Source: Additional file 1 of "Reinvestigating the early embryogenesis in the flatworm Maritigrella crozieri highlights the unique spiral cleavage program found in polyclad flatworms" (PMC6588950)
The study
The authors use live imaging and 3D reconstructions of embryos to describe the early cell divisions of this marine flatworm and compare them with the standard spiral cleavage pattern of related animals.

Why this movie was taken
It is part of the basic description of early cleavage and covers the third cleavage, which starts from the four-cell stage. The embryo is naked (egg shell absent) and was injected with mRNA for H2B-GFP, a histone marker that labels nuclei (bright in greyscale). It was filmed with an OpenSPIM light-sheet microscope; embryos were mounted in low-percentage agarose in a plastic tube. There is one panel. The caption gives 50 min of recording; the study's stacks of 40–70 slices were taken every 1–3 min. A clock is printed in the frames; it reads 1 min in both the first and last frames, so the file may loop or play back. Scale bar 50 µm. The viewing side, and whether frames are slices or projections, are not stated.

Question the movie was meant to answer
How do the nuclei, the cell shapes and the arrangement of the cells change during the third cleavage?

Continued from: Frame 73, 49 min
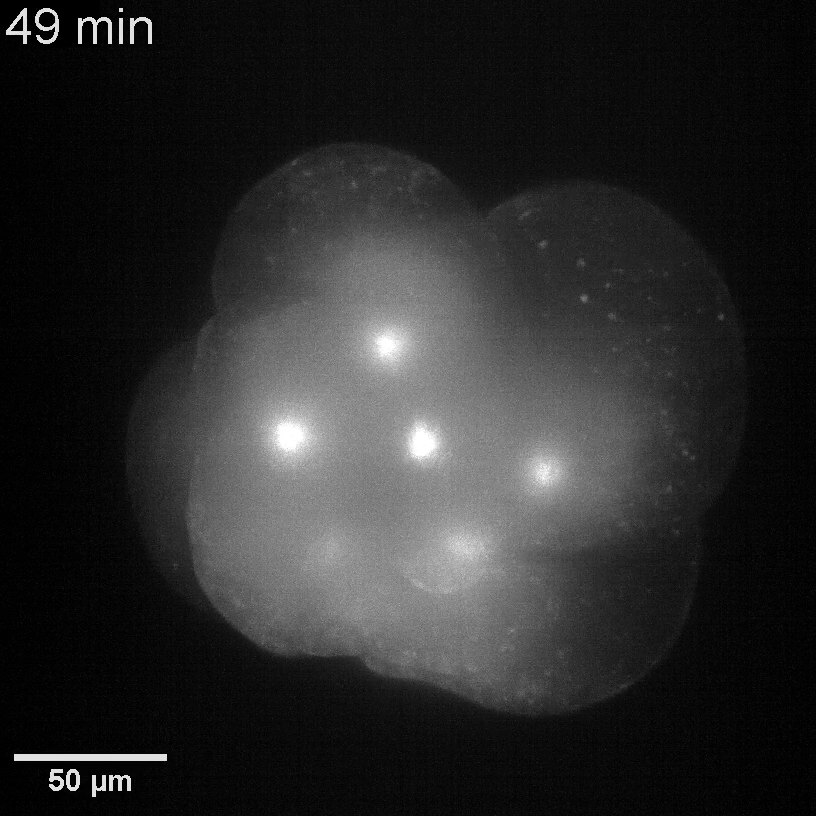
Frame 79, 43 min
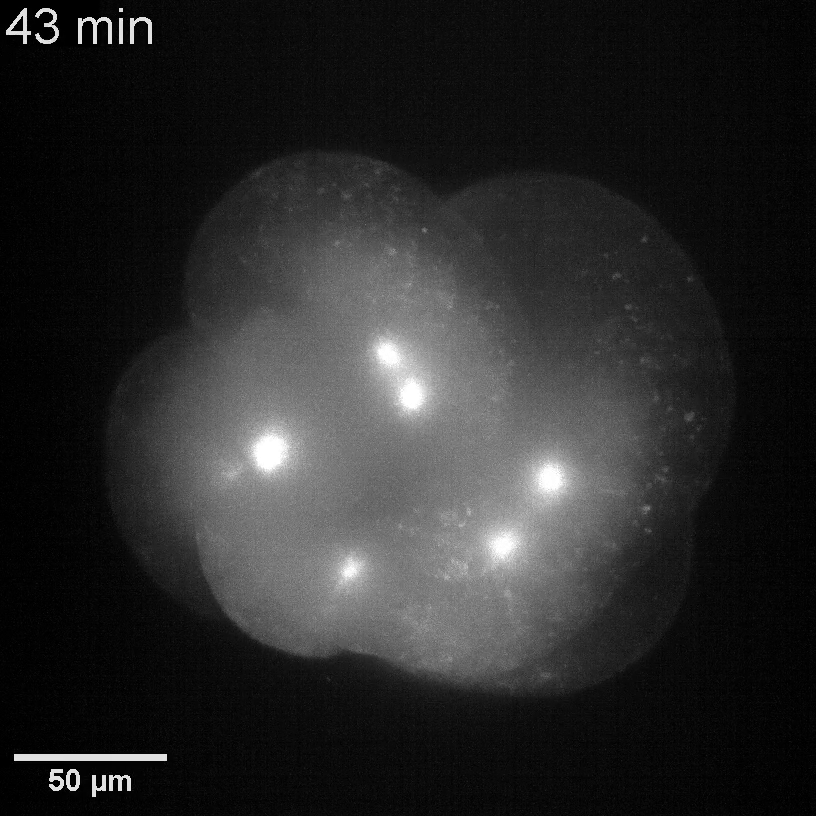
The embryo shows nothing new here: the movie replays 49 to 43 min backward, so the sister sets seem to reunite although the real process is anaphase. In true order, the cell nearest the two-lobed side parts its H2B-GFP sets from about 16 to 31 µm between 43 and 46 min, then nearly stops. The granule-rich cell, already at 27 µm, levels off near 35 µm, confirming its lead of a minute or two.

Both separation axes lean roughly 10° further clockwise by 49 min, against about 4° for the outer clefts. Whole-embryo turning therefore probably explains only part of it; spindle or cortical twisting could add the rest, as could tilting.

The left-hand cell's faint outer patch persists at 43–45 min, about 14–16 µm from the bright set, then fades, strengthening the case for a sister set moving deeper. The faint mass goes from compact at 43 min to diffuse by 49, fitting loss of focus or decondensation; its partner remains unseen.

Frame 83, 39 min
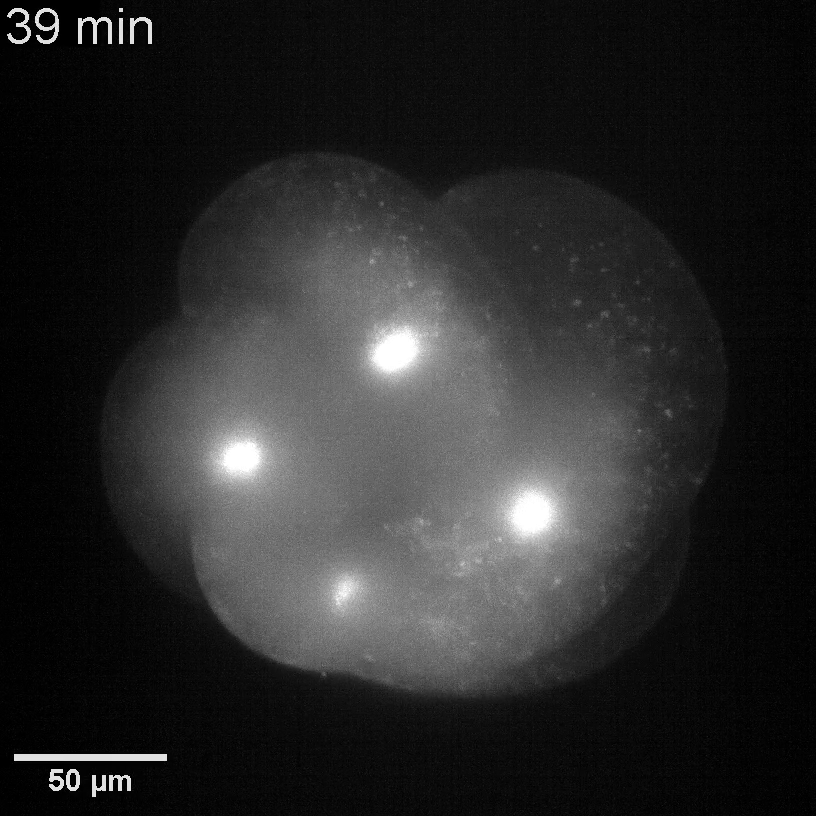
The movie is still running backward, so the apparent fusion of sister sets is anaphase onset in reverse. In true order, the granule-rich cell's H2B-GFP mass is single at 39 min and stretched at 40, and its sister sets are about 15, 20 and 26 µm apart at 41, 42 and 43. That steady pace suggests spindle elongation joins kinetochore pulling early.

The cell nearest the two-lobed side first moves its oval mass inward by about 7 µm, mostly before 41 min, then splits it at right angles to the oval. This fits the oval being a metaphase plate seen edge-on.

The left-hand mass is lengthened at 39 min along the line on which its bright set and faint outer patch then move apart by similar distances, strengthening their reading as sisters. The faint mass moves about 7 µm inward as the new notch in the nearby margin deepens from about 1 to 3 µm, which fits the inner half of a hidden pair with a furrow forming, or the cell reshaping.

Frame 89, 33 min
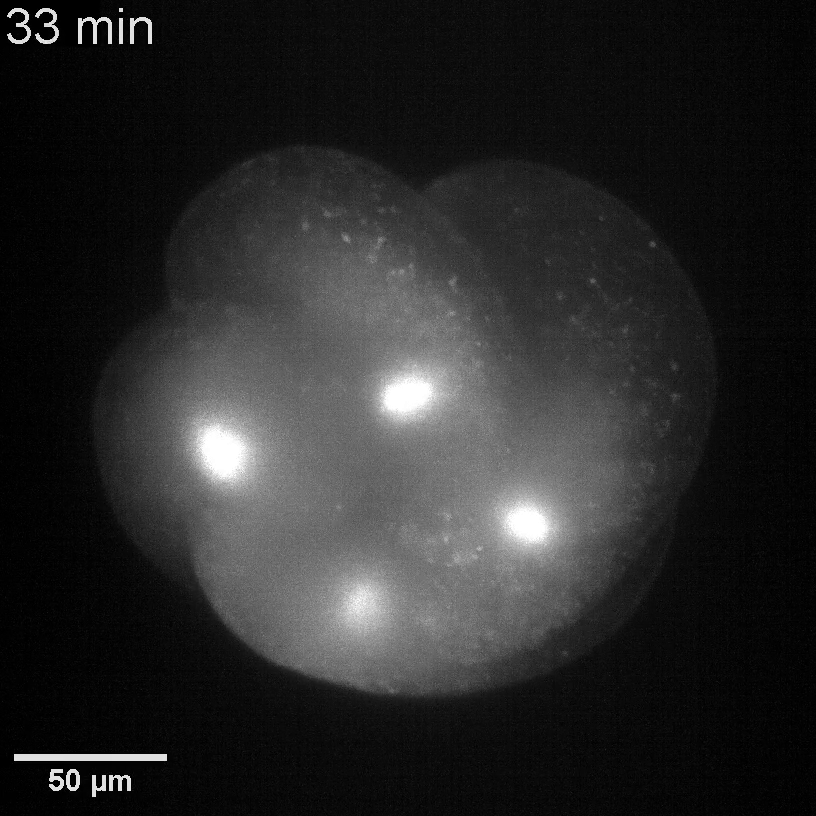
The movie is still running backward, so the bright mass that seems to sink toward the centre really moves outward before anaphase. In true order, from 33 to 38 min the cell nearest the two-lobed side carries its oval, ragged-edged chromosome mass outward by about 19 µm after drift, steadily, then stops. The travel runs roughly at right angles to the oval, close to the axis on which the sisters later split. So the whole spindle probably slides along its own length, perhaps because one aster pulls harder; cell tilting could add to it.

The left-hand mass stays large and oblique until about 36 min, then shrinks and by 39 lies nearly along the line on which its presumed sisters separate. The granule-rich cell's mass loses its own oval at 38 min, shortly before it stretches the other way. In both, that fits a plate reorienting or the first stretch of anaphase. The faint mass shifts and sharpens mainly at 36–37 min, from rising into focus or condensing. No sister sets are yet visibly apart.

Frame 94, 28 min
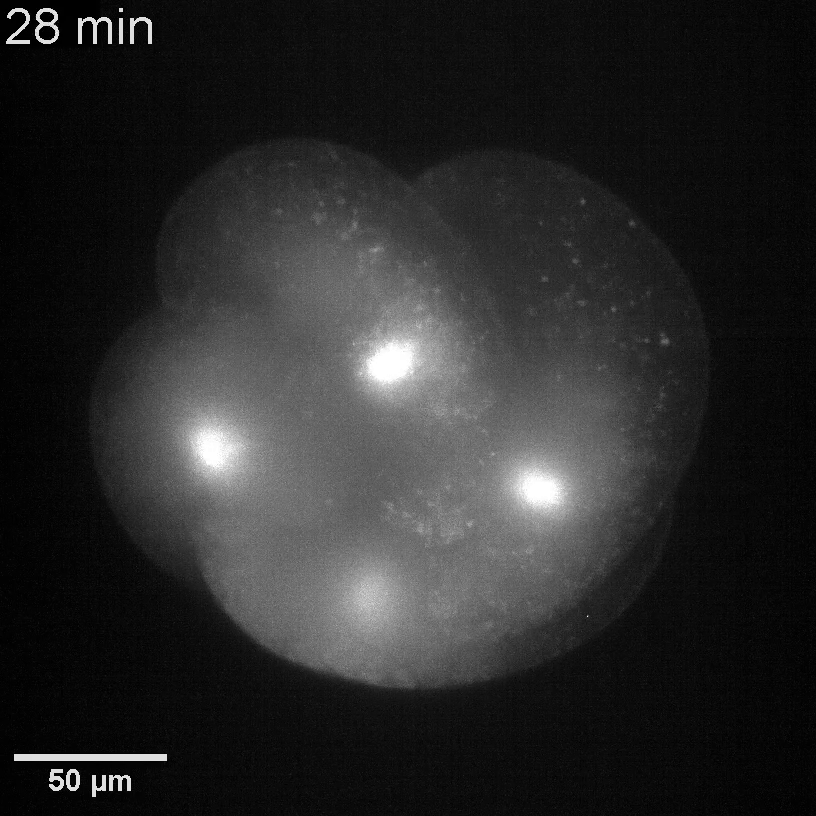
The movie is still running backward, so the masses that seem to spread apart are in truth moving inward, as chromosomes are probably being gathered onto metaphase plates. In true order, the cell nearest the two-lobed side carries its H2B-GFP mass inward mostly between 28 and 30 min, almost stalls, and turns outward by 33. The fuzzy mass seen at 28–30 min becomes a narrow bar by 32, lying roughly across the line of travel. That fits a spindle shuttling along its own axis as opposing asters change their pull, though cell tilting could contribute.

The granule-rich cell moves its chromatin clockwise and inward by about 10 µm at a steady pace, without the reversal, so each cell positions its own chromatin. The left-hand mass barely travels but becomes larger and more oblique.

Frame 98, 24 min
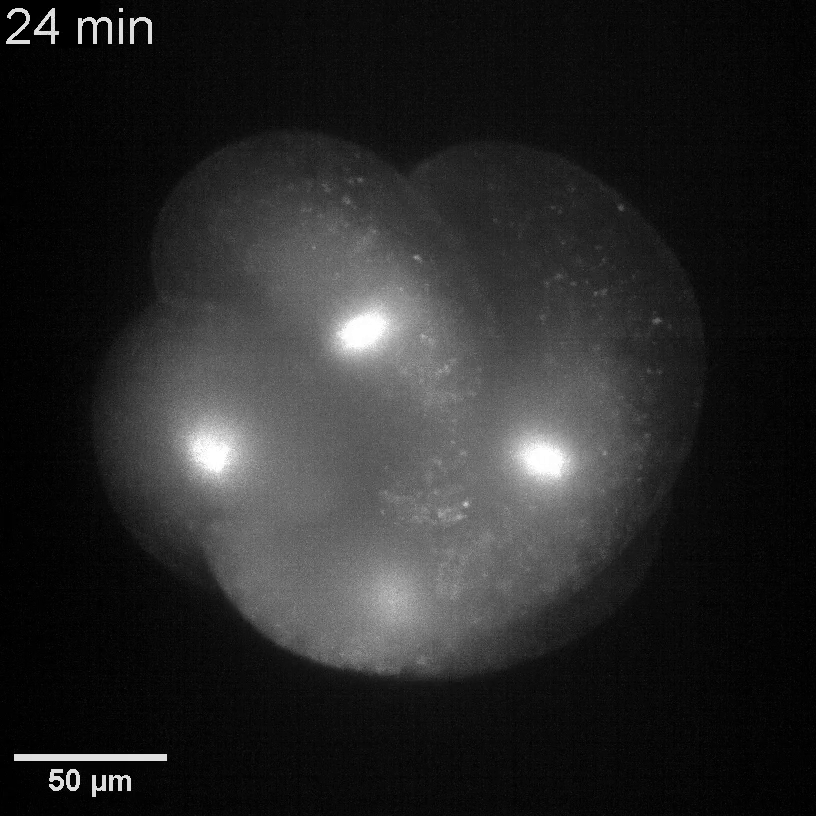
The movie is still running backward, so the chromatin masses that seem to swing counterclockwise and apart are really turning clockwise and gathering inward. In true order, the cell nearest the two-lobed side hardly moves its H2B-GFP mass until 26 min, then speeds up, covering about 11 µm after drift. Its travel lies more across than along the mass's oval. The opposite cell's faint mass shifts about 9 µm, and this pair closes by roughly 11 µm across the embryo.

The granule-rich cell instead makes most of its 7 µm move by 26 min, while the left-hand mass barely shifts. Such staggered timing suggests that each cell moves its own nucleus or forming spindle, probably by astral pulling, within a shared handed bias. Surface granules also move clockwise on one side, so embryo rotation or tilting contributes.

The accelerating mass becomes rounder and fuzzier by 27–28 min, possibly as its nuclear envelope breaks down and chromosomes loosen before forming a plate; tilting could look similar. No sisters have separated.

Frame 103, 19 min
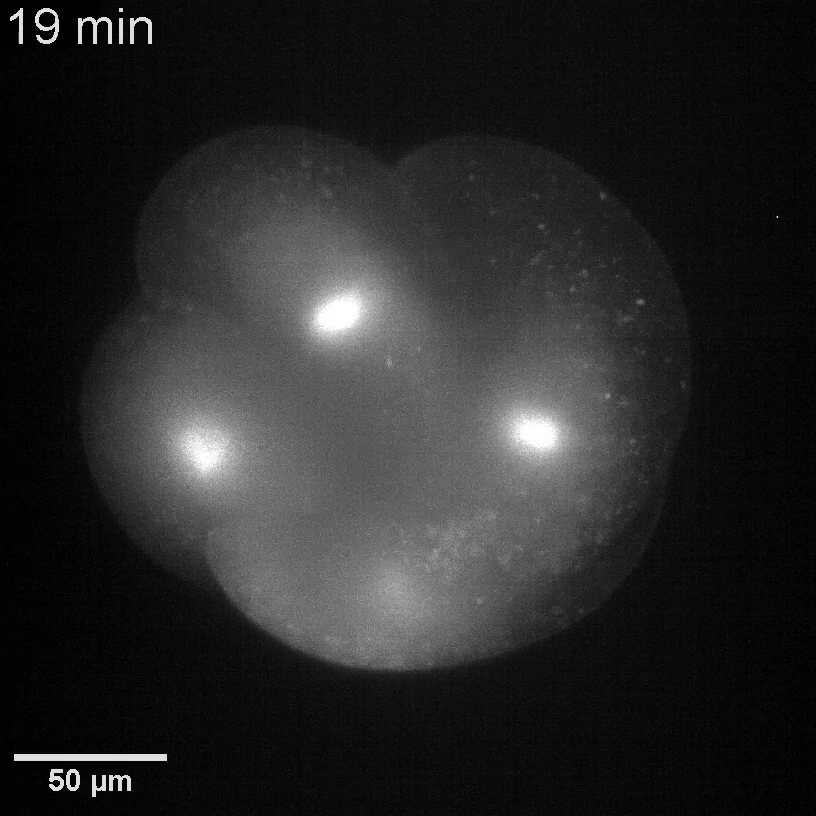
All four cells now join one shared handed turn of their chromatin, before any chromosome separation; the movie still runs backward, so the apparent counterclockwise return is reversed. In true order, from 19 to 24 min, all four H2B-GFP masses turn clockwise around their common centre by a similar 4–6°, while spacing changes little. The clefts on the left and at the two-lobed side turn only about 1–3°, so nuclei or forming spindles probably shift within their cells, carried by handed cortical flow or astral pulling; embryo tilting could still contribute.

This nearly uniform turn precedes the staggered, inward travel after 24 min, suggesting a common bias first and cell-by-cell positioning later. It builds gradually across these minutes.

The brightest ovals keep their shape and almost their tilt, which fits late interphase or prophase. The upper patch of central granules is missing only at 19 min and single masses dim for one stack, so neither marks a biological change.

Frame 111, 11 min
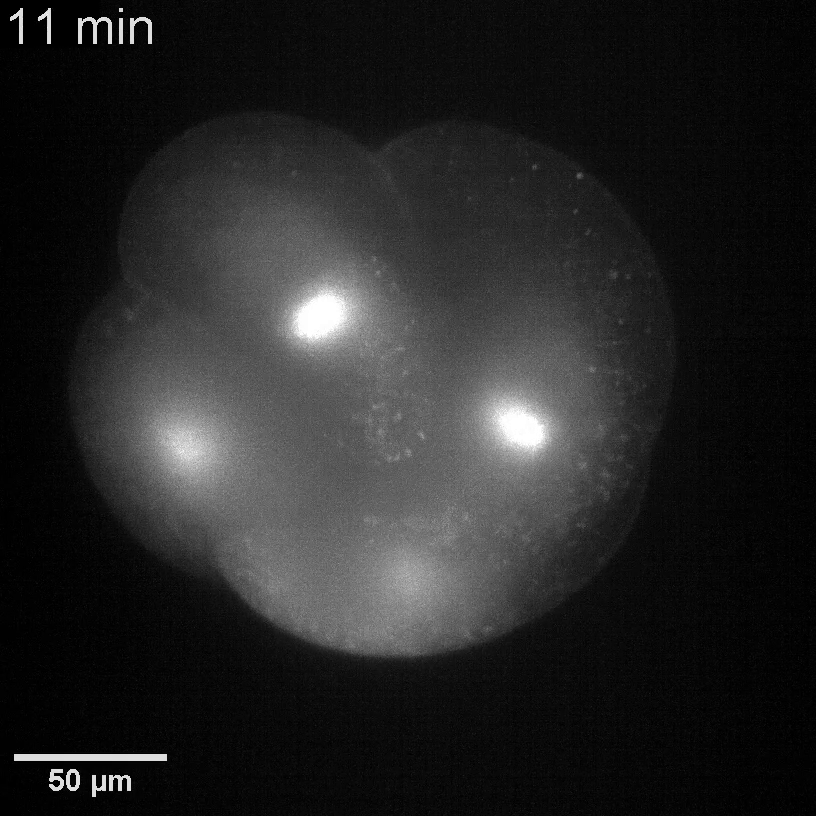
The four cells are still holding undivided chromatin, but in true order (the movie still runs backward) a weak clockwise bias is already present from 11 to 19 min. After allowing for drift, the faint H2B-GFP mass turns about 10° around the common centre and the mass nearest the two-lobed side about 5°, while the other two turn by 1° or less. The faint mass gains roughly 7 µm from the granule-rich cell's mass and closes by a similar amount on the left-hand one. The cleft beside its cell also swings clockwise by about 4°, whereas the upper clefts hardly move, so that blastomere may be reshaping or tilting and carrying its nucleus with it. Uneven movement in two cells thus precedes the turn shared by all four.

The two brightest masses stay compact ovals with nearly constant tilt, which fits late interphase or prophase nuclei. The left-hand mass sharpens overall, probably by rising into focus, although condensation could contribute.

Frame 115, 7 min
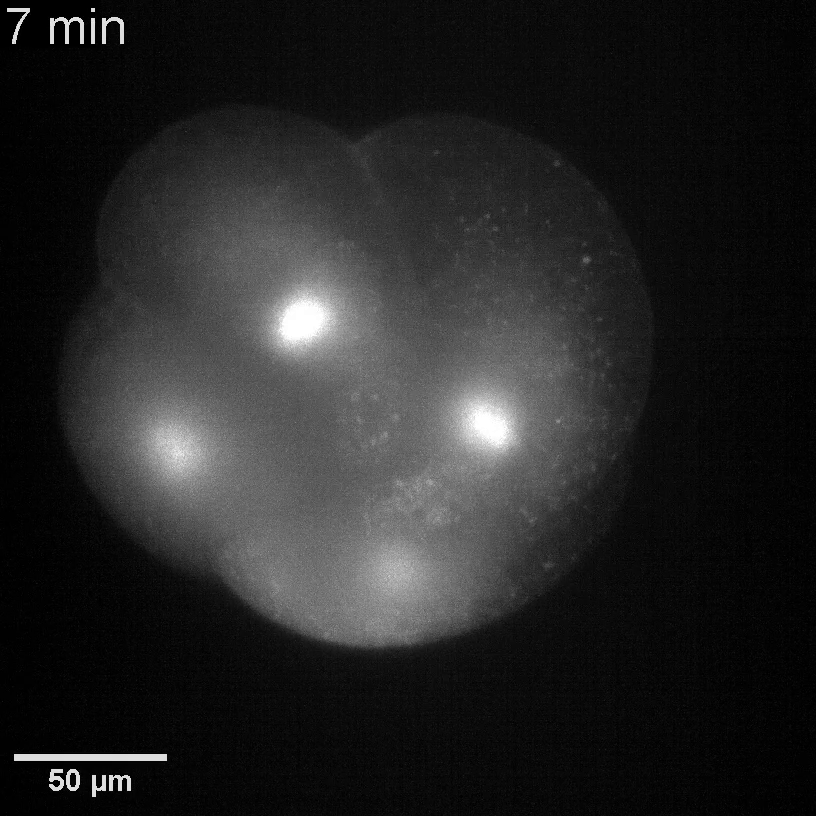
The four-cell embryo is still spacing out its undivided chromatin before the shared clockwise turn gets going; the movie still runs backward, so the masses that seem to draw together are really spreading. In true order, from 7 to 11 min all six gaps between H2B-GFP masses widen by about 2–8 µm. The granule-rich cell contributes most, carrying its mass outward by roughly 5–6 µm after drift, and its gap to the left-hand mass grows at a steady pace. With mitosis still far off, this is more likely an interphase or prophase nucleus being moved by astral pulling than a spindle shifting, though cell tilting could contribute.

Lines joining opposite masses turn only about 1°, so the chromatin shows no real handed turn yet. The clefts shift slightly clockwise instead, which fits whole-embryo tilting or early cell reshaping.

The two brightest masses become slightly more oval, possibly as the nuclei tilt or change shape, but saturation limits this reading. No sister sets or furrows appear.

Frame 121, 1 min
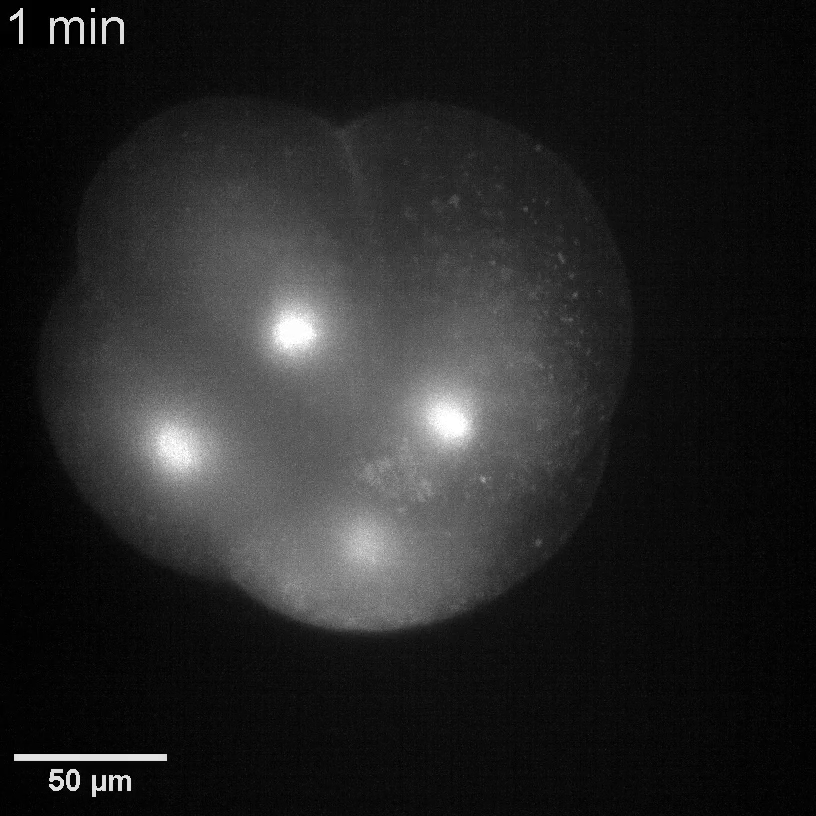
The four cells are carrying their nuclei away from their shared contacts, roughly 40 minutes before they divide; the movie still runs backward, so the apparent gathering inward is reversed. In true order, from 1 to 7 min, all six gaps between H2B-GFP masses widen by about 4–14 µm, at a fairly steady pace. After allowing for drift, each mass moves outward by roughly 6–8 µm, while the embryo keeps its width. Tilting of the whole embryo would not readily widen crossing pairs together.

Lines joining opposite masses turn only 1–3°, and in opposite directions, so the chromatin shows no shared twist yet. This is therefore better read as nuclei being centred in their cells, probably by asters after the previous cleavage, than as a handed positioning for division. The cell surfaces are less still: the cleft beside the faint-mass cell moves about 7° clockwise while the one at the two-lobed side stays put, so that cell may already be reshaping, or the embryo tilting.

The left-hand and faint masses blur as the central granules come into view, which fits a shift in depth. No sisters or furrows appear.

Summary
The four-cell embryo positions its nuclei, then divides its chromosomes along tilted axes; H2B-GFP reports only the chromatin. From 1 to about 11 min, four undivided masses spread apart, probably as asters centre the nuclei. A weak, uneven clockwise bias follows, and from 19 to 24 min all four masses turn clockwise by about 4–6° while the clearest clefts turn 1–3°. From 24 to 38 min each cell moves its chromatin on its own schedule, and in one cell a narrow, plate-like bar forms by 32 min. Anaphase begins at about 40 min in the granule-rich cell and 42 min in the cell nearest the two-lobed side. Their sister sets reach about 31–37 µm apart by 46 min and then hold. The left-hand cell probably divides at 39–40 min, partly along depth. The fourth cell's partner set is never seen, but its margin indents from 39 min, so it is probably dividing too. Spindle elongation and astral or cortical forces are the likely drivers, though unlabelled. The movie holds at 50 min and then only replays backward.

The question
The movie answers this partly. The nuclei are answered best: four undivided masses at 1 and 28 min become at least six visible sets by 49 min. Four inner sets form a rough square with sides of about 36–46 µm, each inner set in the two clear pairs lying clockwise of its outer partner. Frames at 40–49 min, and the authors' arrows at 50, support an oblique division. It is dexiotropic, as described for polyclads (PMC3379954), if this is the animal side and the image is not mirrored, as raw images from this group's microscope can be (PMC4929743). Cell shape changes in two phases. Before division, the cleft beside the faint-mass cell creeps about 23° clockwise while the other clear clefts move 5–11°. From 39 min a new notch forms in that cell's margin, reaching about 4 µm by 46, a deeper lobe beside the granule-rich cell is uncovered, and curved inner margins appear, so the outline becomes lobed. Completed cytokinesis, unequal daughter size and the final eight-cell arrangement are not shown.

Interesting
1. Handedness may begin before anaphase. The chromatin turns clockwise by 19–24 min, about 16 min before sisters part, and one cleft shifts earlier still. In a dextral snail an actin-dependent deformation precedes spindle tilt at this cleavage (PMC5052593), so an early chiral cortical force is possible here. Confidence is moderate to low, because the embryo drifts and may tilt. Membrane and microtubule labels in tracked 3D stacks, with mild actomyosin inhibition, would test this.

2. One spindle may shuttle. The cell nearest the two-lobed side moves its chromatin inward at 28–30 min, then outward by about 19 µm at 33–38 min, close to its later division axis. Shifting aster pull could explain it. I am fairly sure of the movement, less of the cause. Imaging tubulin and cutting asters with a laser would test it.

3. The cells divide one or two minutes apart. This could reflect early differences between quadrants or simple variation. I am fairly sure for the two clear pairs only. Timing anaphase in many embryos with known lineage, including uninjected controls, would show whether the order is fixed.

